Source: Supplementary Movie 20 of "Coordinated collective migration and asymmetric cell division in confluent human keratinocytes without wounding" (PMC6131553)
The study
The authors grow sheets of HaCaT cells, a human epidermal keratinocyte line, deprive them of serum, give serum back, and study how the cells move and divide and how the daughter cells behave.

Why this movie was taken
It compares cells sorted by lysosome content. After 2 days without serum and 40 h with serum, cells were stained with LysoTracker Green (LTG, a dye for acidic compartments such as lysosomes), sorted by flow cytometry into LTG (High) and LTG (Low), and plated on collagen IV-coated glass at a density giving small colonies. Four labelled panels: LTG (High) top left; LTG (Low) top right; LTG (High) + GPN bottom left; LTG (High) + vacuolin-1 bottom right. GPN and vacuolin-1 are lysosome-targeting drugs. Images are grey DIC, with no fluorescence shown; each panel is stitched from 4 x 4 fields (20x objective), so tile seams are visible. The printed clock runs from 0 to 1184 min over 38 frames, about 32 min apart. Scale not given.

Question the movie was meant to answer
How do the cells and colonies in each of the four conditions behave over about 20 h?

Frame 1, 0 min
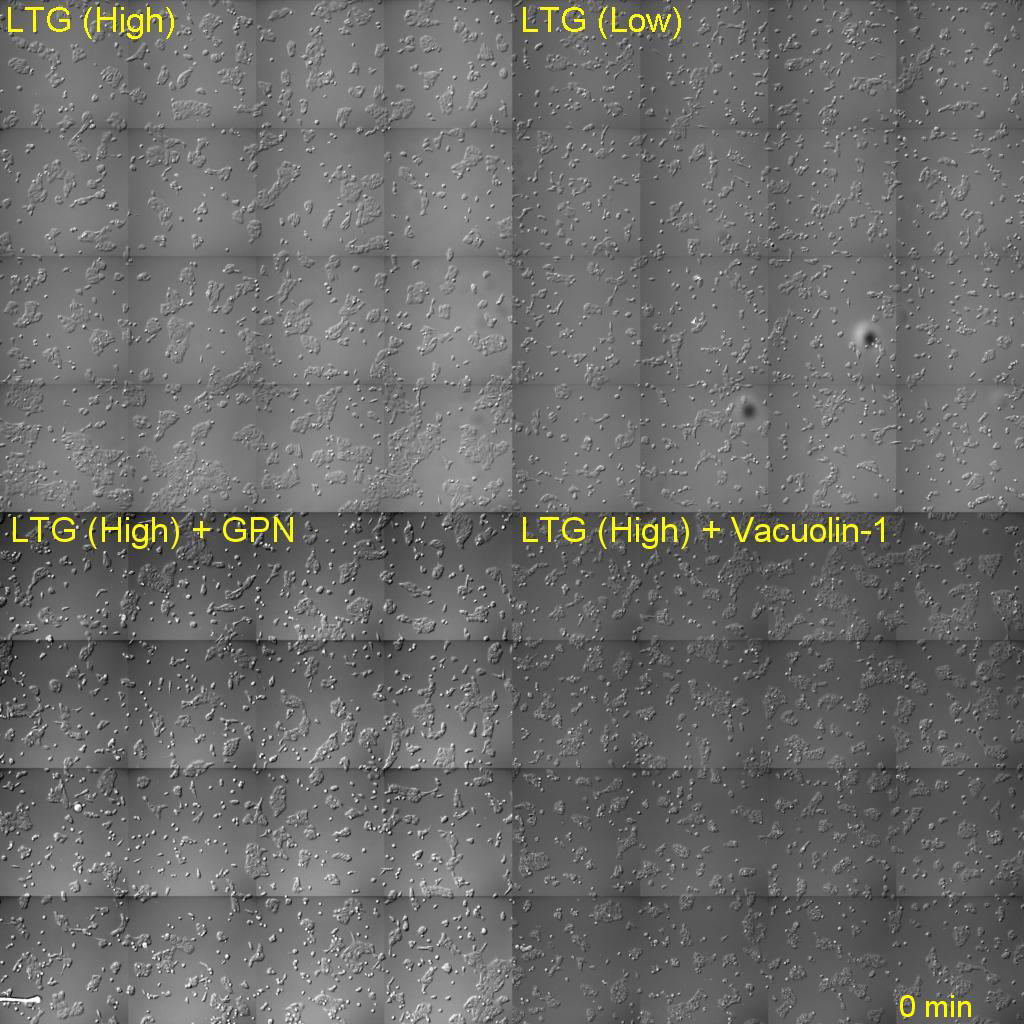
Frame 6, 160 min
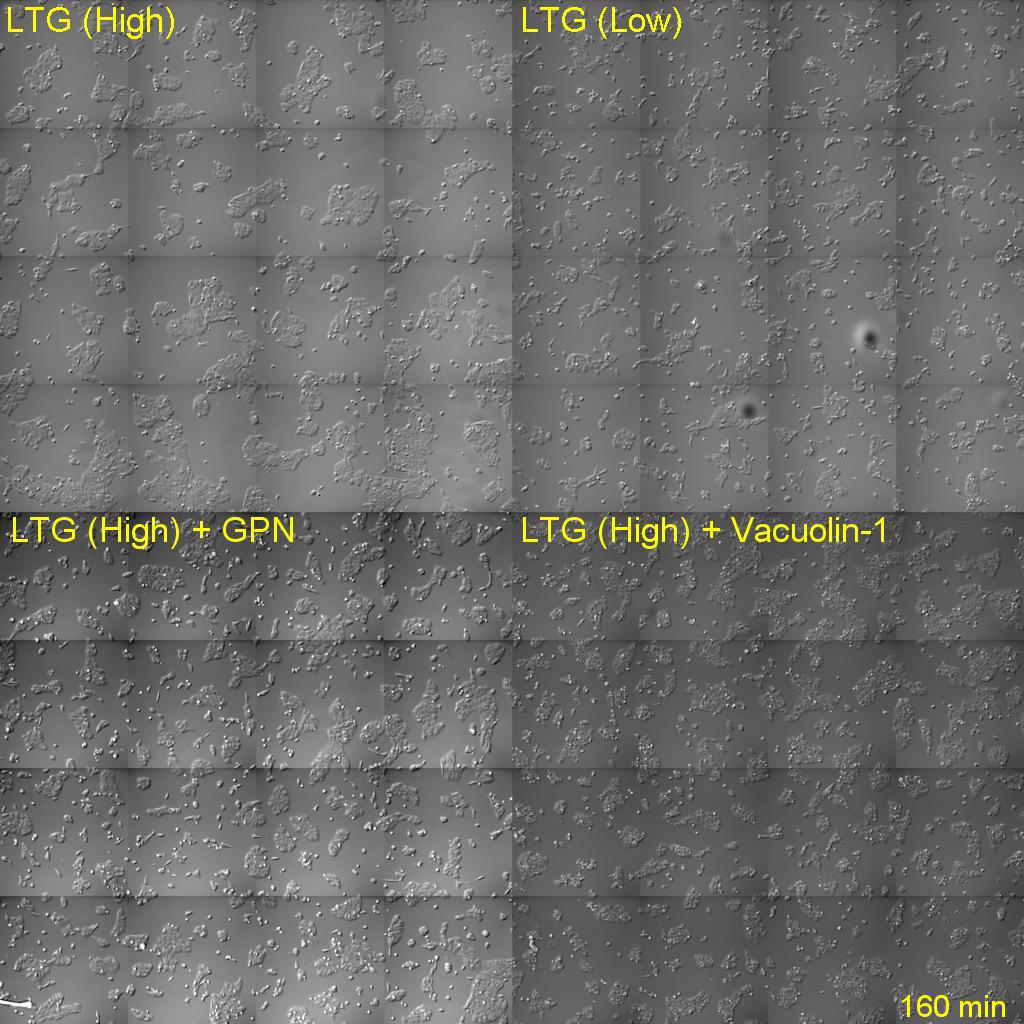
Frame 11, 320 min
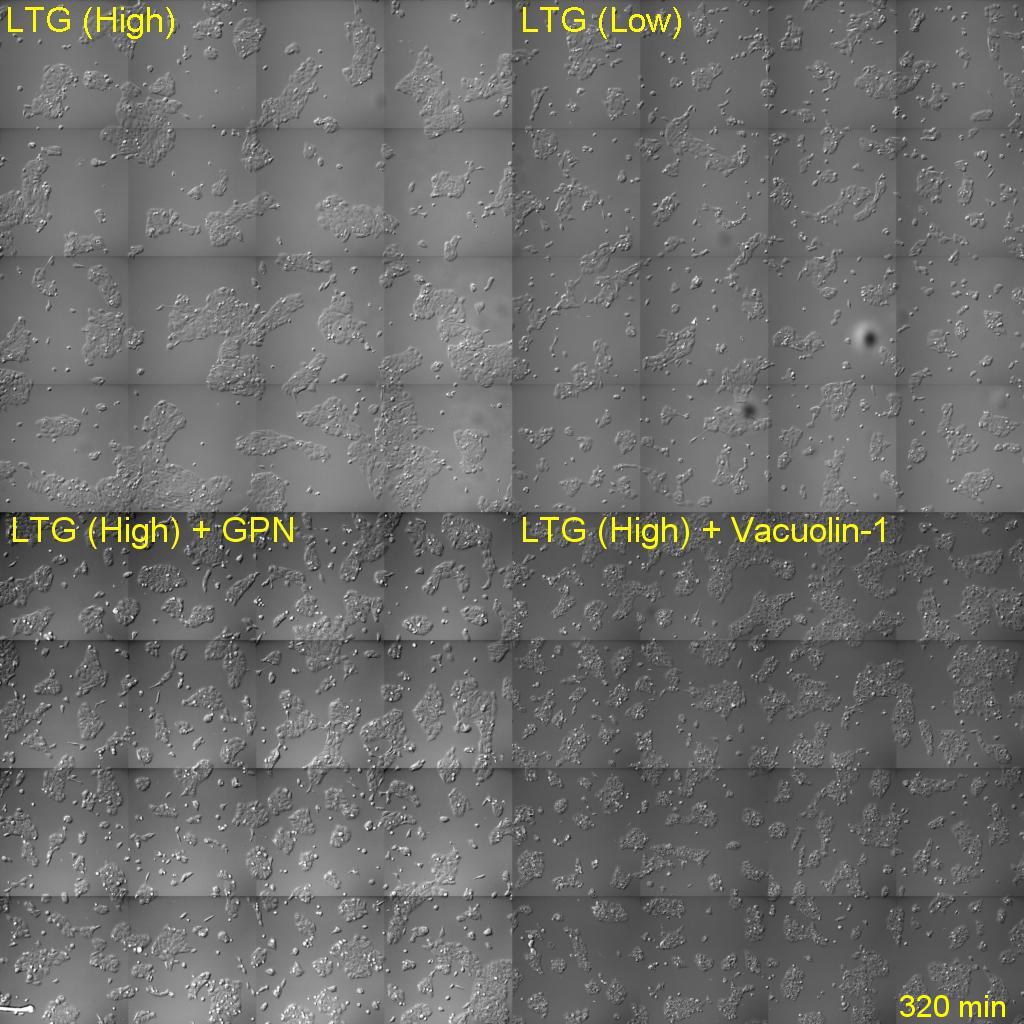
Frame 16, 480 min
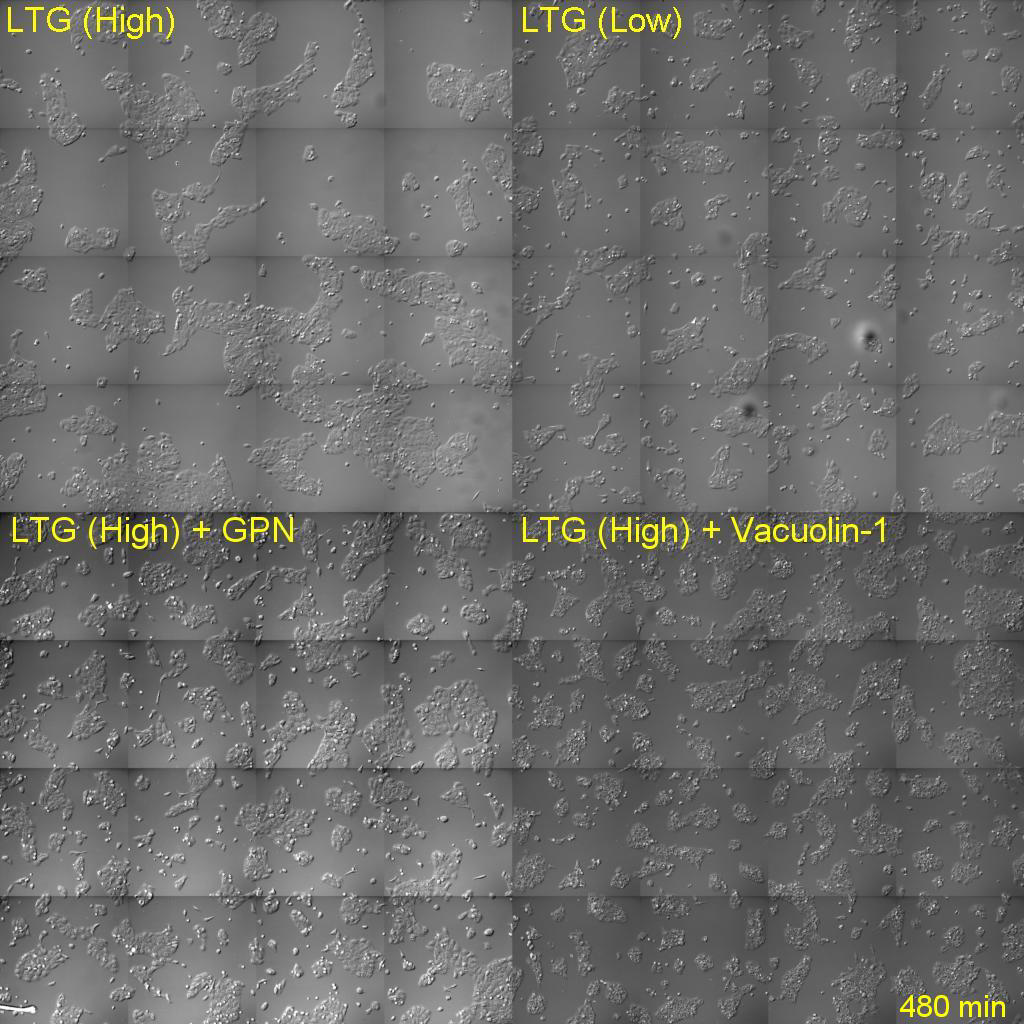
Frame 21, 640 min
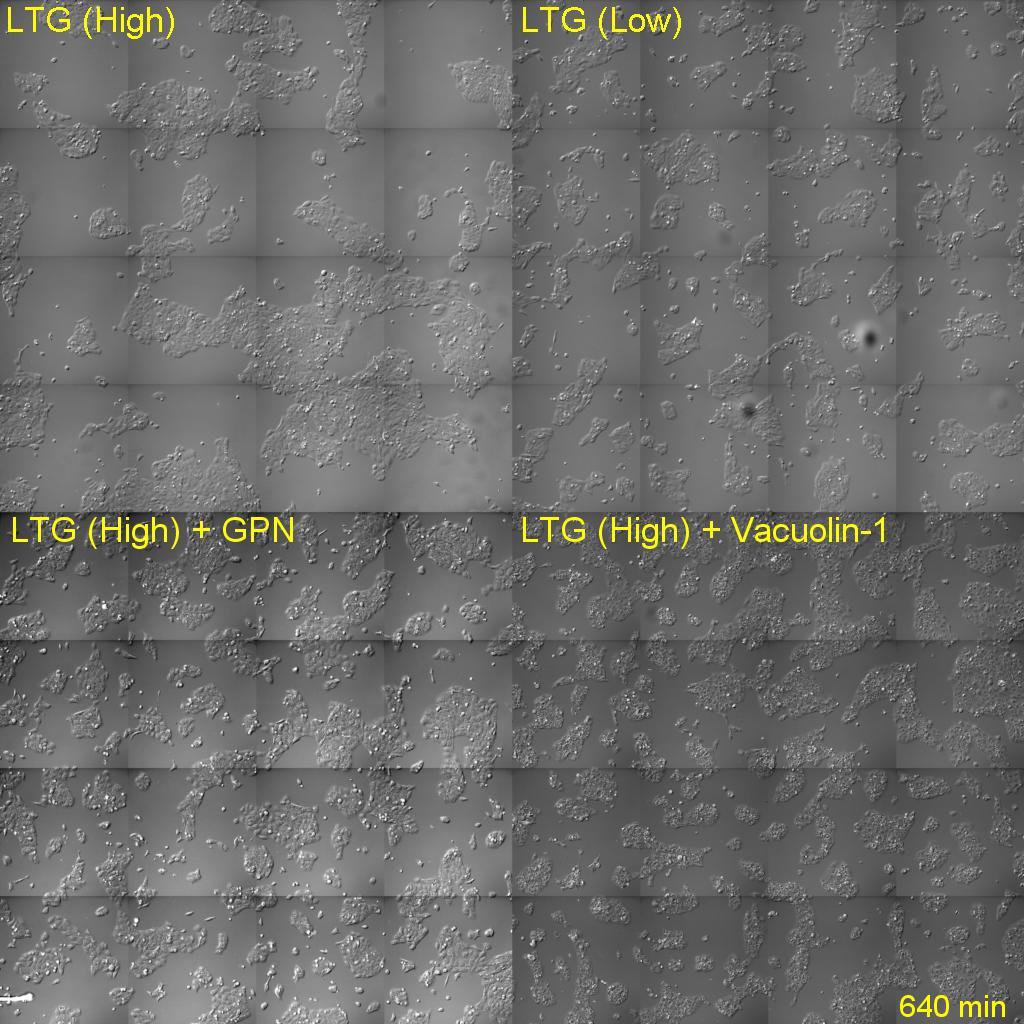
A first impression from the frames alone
The motility difference between LTG (High) and LTG (Low) cells widens over 20 h instead of relaxing. Seen: High colonies travel, stretch and coalesce into one linked mass. Low cells gather into scattered bands and islands. My notes put Low travel at about two-thirds of High early on and about half from 480 min, even after Low cells have built broad islands. Inference: if LysoTracker content were only a momentary state, the populations should converge as lysosomes are remade and daughters mix. Divergence suggests either a heritable or long-lived state, or positive feedback in which larger groups move faster. Initial clustering differs and other traits may be sorted along with the dye, so causality is open.

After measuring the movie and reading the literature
Lysosome-rich cells stay faster; gap never steadily widens
In this one movie, skin cells sorted for strong staining of acidic compartments moved faster than weakly stained cells in every one of 37 intervals over 20 hours, but the difference did not keep widening and by some measures narrowed in proportion.

First, what cannot be tested: the movie has one well per condition and no stain after sorting. Replicate wells, re-staining at 20 h and mixed cultures are missing, so neither cause nor heritability can be settled here.

Keratinocytes sorted for high LysoTracker signal do move faster. Motion inside colonies was greater in High in 37 of 37 intervals, and every one of 16 High tiles exceeded every one of 16 Low tiles. High colonies meet and fuse into one mass, while Low colonies stay as islands at similar total coverage. The method recovered known shifts and read the drug panels as slow.

The claim that the gap widens over 20 h does not hold. Both populations speed up at first, then level off. By means, Low runs at 0.58 of High in the first epoch and 0.59 in the last. The absolute gap grows modestly early and not after frames 11-16. Medians and 75th percentiles instead show proportional narrowing (0.41 to 0.57 and 0.53 to 0.66), partly because Low loses many near-static objects; leaving those out gives a slight widening (0.75 to 0.65). Edge remodelling shows an early rise and a plateau. Whole-colony travel goes from 0.79 to 0.58 and later drifts back to about 0.7, with limits that include equality at the end. The reader's 'two-thirds to half' is that early step.

A state that vanishes within hours is disfavoured, but slow partial convergence is not excluded. Growing feedback from group size is also disfavoured: in colonies above 150 px, speed is flat or falls with size in 4 of 4 tests, and High leads in 9 of 9 size-matched cells. Two results go the other way: speed rises with area when the smallest groups are counted, and big High colonies led small ones in some epochs.

The simplest reading is a motility difference already present at the start of imaging and outlasting the movie. That lysosomes themselves maintain it is inference; other traits may have been sorted along with the dye.

The paper already reports the core: Fig. 7g-h gives the speed and distance difference over four experiments, and Supplementary Fig. 11 shows more LAMP-1 and LAMP-2 in High cells at two days. It averages over 20 h and does not match colony size. The nearest outside result opened is breast cancer cells that stay fast or slow for many passages after migration sorting. What is left as new is a single-well time course, of low interest.

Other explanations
1. Larger groups move faster (positive feedback): about 10% as main cause. For: with small groups included, speed rises with area (coefficient 0.23, 0.13 to 0.32); in a check High big colonies exceeded small ones in 4 of 7 epochs. Against: in colonies >150 px the PIV size slope is zero or negative in 4 of 4 panel-by-half tests (High late -0.03, -0.39 to 0.43; Low late -0.31, -0.59 to -0.05); centroid speed rho 0.06 in High and -0.09 in Low; gap in 9 of 9 size-matched cells.
2. Real divergence through 20 h: about 7%. For: early rise of the mean and edge gaps; ratio 0.75 to 0.65 among vectors >=1 px. Against: no change after frames 11-16, time interaction near zero, narrowing medians.
3. Slow partial convergence: about 25%, overlapping the leading account. For: median ratio 0.41 to 0.57, 75th percentile 0.53 to 0.66, NCC>0.5 subset 0.27 to 0.51, net displacement. Against: mean flat; static debris or unspread Low cells early would give the same; boundary gap does not close.
4. More debris, rounded or late-spreading cells in the Low well, or different plating: about 25% as a contributor. For: 35% of early Low vectors are near-static against 10% in High; Low starts less clustered. Against: gap remains without vectors <1 px and in colonies >=150 px.
5. Drift or contrast artefact: under 3%; no drift, and the authors' manual tracks agree.

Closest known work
PMC6131553 (source, opened; nearest): same High>Low difference in 4 experiments and LAMP persistence at 2 days; left as new here is only the time course and size matching, from one well. 
PMC10468890 (opened): breast cancer lines sorted on migration stay high and low movers for up to 20 passages; a lasting motility state, but selected by 20 further rounds of migration sorting, not by lysosomes. 
PMC3461042 (opened): GPN and vacuolin-1 slow glioma migration; no sorting. 
PMC6904747 (opened): optical-flow speed of human keratinocyte colonies, largely constant over the recording; no lysosome sort. 
PMC8836802 (abstract only): unequal lysosome inheritance and Notch in neural stem cells; not motility. 
PMC7946642 (abstract only): vacuolin-1 inhibits cancer cell migration.

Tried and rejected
First PIV (24-px window, unclipped): NCC about 0.35 and only 13-30% of High vectors above 0.5; replaced. Its NCC>0.5 subset suggested convergence (0.27 to 0.51), reported as a rival. A null by 180-degree rotation inverts DIC shading; replaced by tile shift. Raw frame difference falls in both panels but mixes contrast with motion. Four-step net displacement suggests convergence but only 14-25 High segments survive merging. My earlier reading that the ratio is constant at 0.58 was dropped after medians and 75th percentiles showed narrowing. Single-cell tracking was not attempted: cells are a few pixels wide and move about their own width per frame.

